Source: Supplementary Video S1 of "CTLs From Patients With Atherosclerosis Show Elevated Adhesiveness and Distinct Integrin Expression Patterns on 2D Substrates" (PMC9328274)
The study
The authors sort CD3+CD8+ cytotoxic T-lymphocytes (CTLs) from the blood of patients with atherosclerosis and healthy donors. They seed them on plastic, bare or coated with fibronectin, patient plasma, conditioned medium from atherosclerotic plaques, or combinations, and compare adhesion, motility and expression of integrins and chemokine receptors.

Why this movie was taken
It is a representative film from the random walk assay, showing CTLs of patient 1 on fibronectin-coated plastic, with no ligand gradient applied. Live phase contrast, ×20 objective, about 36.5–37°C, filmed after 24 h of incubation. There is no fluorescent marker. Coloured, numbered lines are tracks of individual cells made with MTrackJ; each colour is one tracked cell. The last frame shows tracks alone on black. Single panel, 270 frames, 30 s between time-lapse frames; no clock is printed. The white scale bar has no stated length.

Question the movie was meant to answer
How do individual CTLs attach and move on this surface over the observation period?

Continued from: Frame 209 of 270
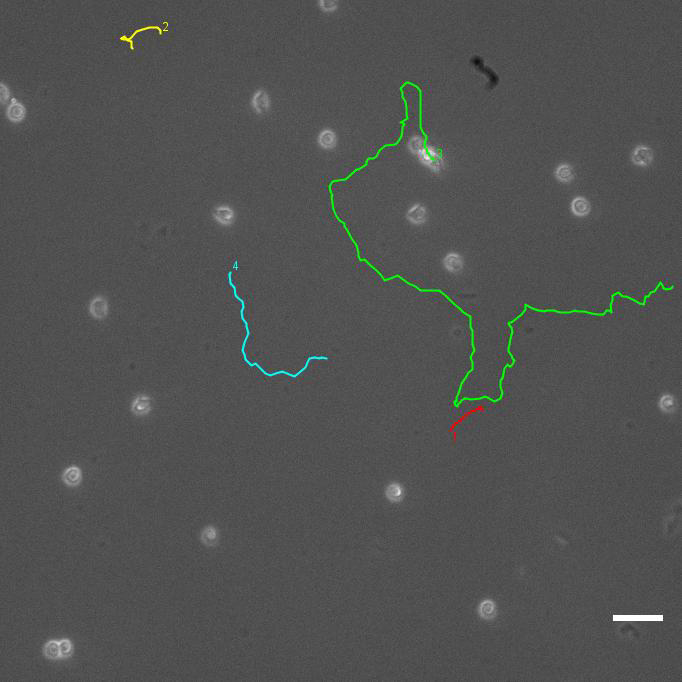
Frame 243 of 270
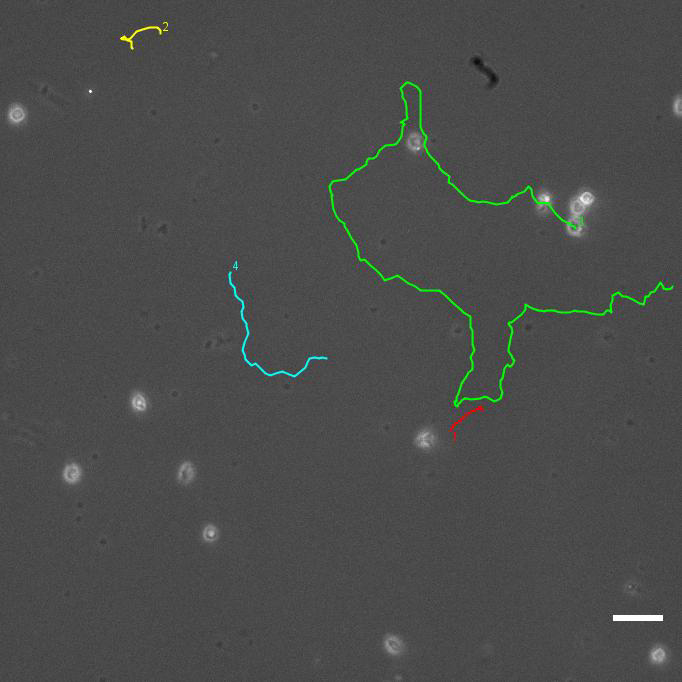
Cell 3 carries its hitchhiker to another fixed cell and there loses it. Over 17 minutes it adds about nine cell diameters of path, roughly 4 µm/min with the same size assumption, slowing and jogging around the middle before quickening. It now heads mostly downstream, so its earlier upstream runs probably reflect random turning more than flow sensing. Flow may assist this heading, but the slow, kinked path fits active crawling better than loose drift.

It leaves the fixed round cell it had passed, which weakens attraction to that neighbour. For nearly the whole interval a bright, compact body, probably the same one throughout, shifts around cell 3's rear and side while the dark, spread part leads. About two minutes before the end, cell 3 brushes a fixed round cell and all three touch. The compact body then stays with the fixed cell, turning around it, and cell 3 is bare again. This hand-over suggests weak cell–cell bonds that any anchored neighbour can replace. Another bright body on cell 3's path at the very end appears for only one frame, so it is a passing cell.

About six round cells hold still without crawling, while loose cells are again replaced.

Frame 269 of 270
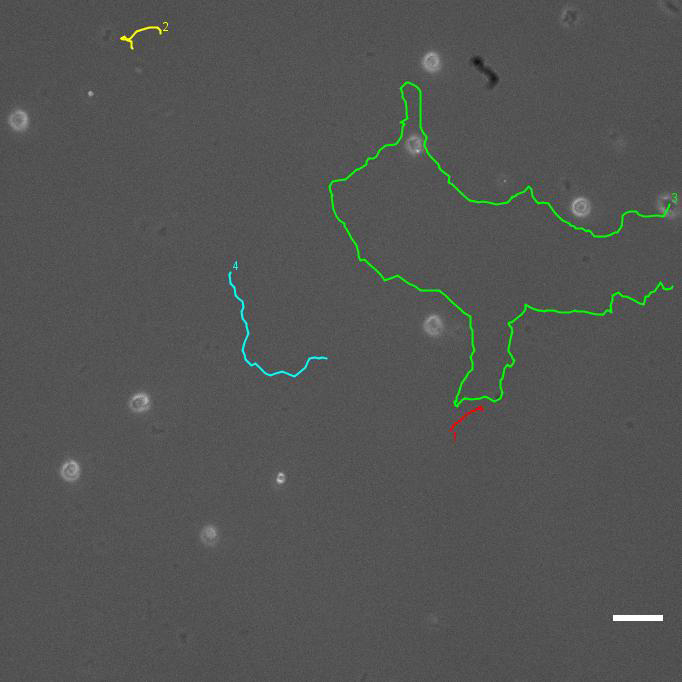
Cell 3 ends its long walk near where it entered the field, showing sustained motility with little lasting direction. Over these 13 minutes it adds about six cell diameters of path, roughly 3–4 µm/min with the same size assumption. It is slow beside the fixed round cell, then crawls on mostly downstream, with a brief jog across the flow. It stays flattened and lobed, fitting repeated protrusion on short-lived contacts. Summed over about two hours, its path is close to 60 diameters, yet it ends under five from its first tracked point, as a persistent random walk can do. Both ends lie at the same edge of the field, so part of this closeness may come from which stretch of its walk the field could catch.

The fixed neighbour stays behind, so contact did not halt cell 3. The cell it had handed to that neighbour is lost within about one and a half minutes, so that contact also was weak.

About six round cells remain attached without crawling, while loose cells, now few, and a small bright body still drift past. In this field, adhesion is uncommon and sustained crawling rarer still.

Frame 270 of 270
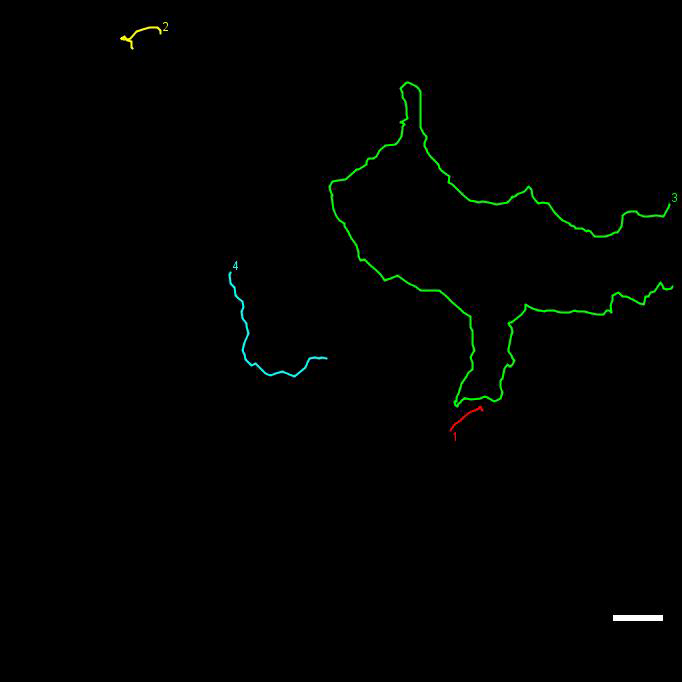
No new cell behaviour can be read here, because the final frame keeps only the tracks, and none has grown. They summarise how differently the few T cells that gripped the fibronectin performed. Cell 3 ends under five diameters from its start after a path of close to 60, a ratio near 0.08. Cell 4 ends about seven diameters away after nearly ten, but its straighter path partly reflects its short attachment before it was lost. Cells 1 and 2 moved only a couple of diameters; drag may have helped cell 2, but cell 1 ran against the flow.

Crawling probably needs integrin bonds strong enough to resist flow yet brief enough to release, together with a polarised actin–myosin cortex. Drifting cells probably lack the bonds and fixed round cells the polarity, and neither leaves a track, so this map over-represents motile cells. One looping path fits a persistent random walk but cannot prove it, and my speeds still rest on an assumed cell size.

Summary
Circulating T cells probably crawl on fibronectin only if their integrins bind firmly enough to resist drag yet release, and if actin and myosin polarise the cell. Over about 134 minutes, few did both. Medium flow carried most round cells past at a little over two diameters per 30 s throughout, without weakening, while the number in view fell from about 70 to about 14. Cell 1 spread, crawled two diameters upstream and was gone by 7 minutes; cell 2 moved about two diameters and let go near 10. Cell 3 entered the field crawling upstream at about 7 minutes and kept crawling to the end, with pauses and sharp turns. Its path of close to 60 diameters ended under five from its start, at the same field edge. Cell 4 stopped at its site at about 72 minutes, crawled within a minute and was lost at 89, probably by detaching. About six round cells held fast without crawling.

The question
The movie answers this partly. Attachment is uncommon, and crawling rarer: most cells drift away (frames 19–26), while isolated round cells stay put without migrating, two of them for the whole movie. Four cells were tracked and two crawled for long. Cell 3 went upstream from the start (frames 17–35), then turned repeatedly (69–269), at roughly 3–4 µm/min if cells are 7–8 µm wide. Cell 4 crawled steadily (146–178), then vanished within 30 s. Cell 3's looping path (270) fits a persistent random walk but cannot prove it. The authors' companion movie of the same patient's cells on bare plastic shows a similar drift and six tracked cells, so one field of each does not show that fibronectin raises attachment. The unstated scale and the background flow limit speeds. Many drifting bodies look cup-shaped as they tumble, so some may be leftover red cells, and the non-adherent share of true T cells is uncertain.

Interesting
1. Attachment, spreading and crawling come apart. Cells 1 and 4 went from round to crawling within about a minute, yet other round cells stayed attached for up to two hours without spreading. These may have bonds without polarity, or be dying; a bright central spot in some does not settle this. I am confident of the behaviour, not the cause. Annexin V, F-actin imaging and added CXCL12 would separate these.

2. Cells 1, 3 and 4 first ran upstream, while cell 2 went downstream. In other work T cells go upstream on ICAM-1 but downstream on VCAM-1 alone, at a shear rate of 100 per second [PMC6527389]. The drift here is probably far weaker, and cell 3 later went downstream, so chance is likelier than flow sensing. Confidence is low with four cells. Tracking many cells under still, controlled and reversed flow, with α4β1, α5β1 or LFA-1 blocked, would test it.

3. Anchored cells catch drifting ones. Cell 3 carried a round cell, probably the same one, for about 25 minutes and then lost it to a fixed cell, while one fixed pair lasted about half an hour. Contacts between drifting cells broke sooner. Selectin or LFA-1 tethering is possible, as is simple obstruction. I am fairly sure of the capture, not the mechanism. Blocking L-selectin or LFA-1, with inert beads as controls, would tell.

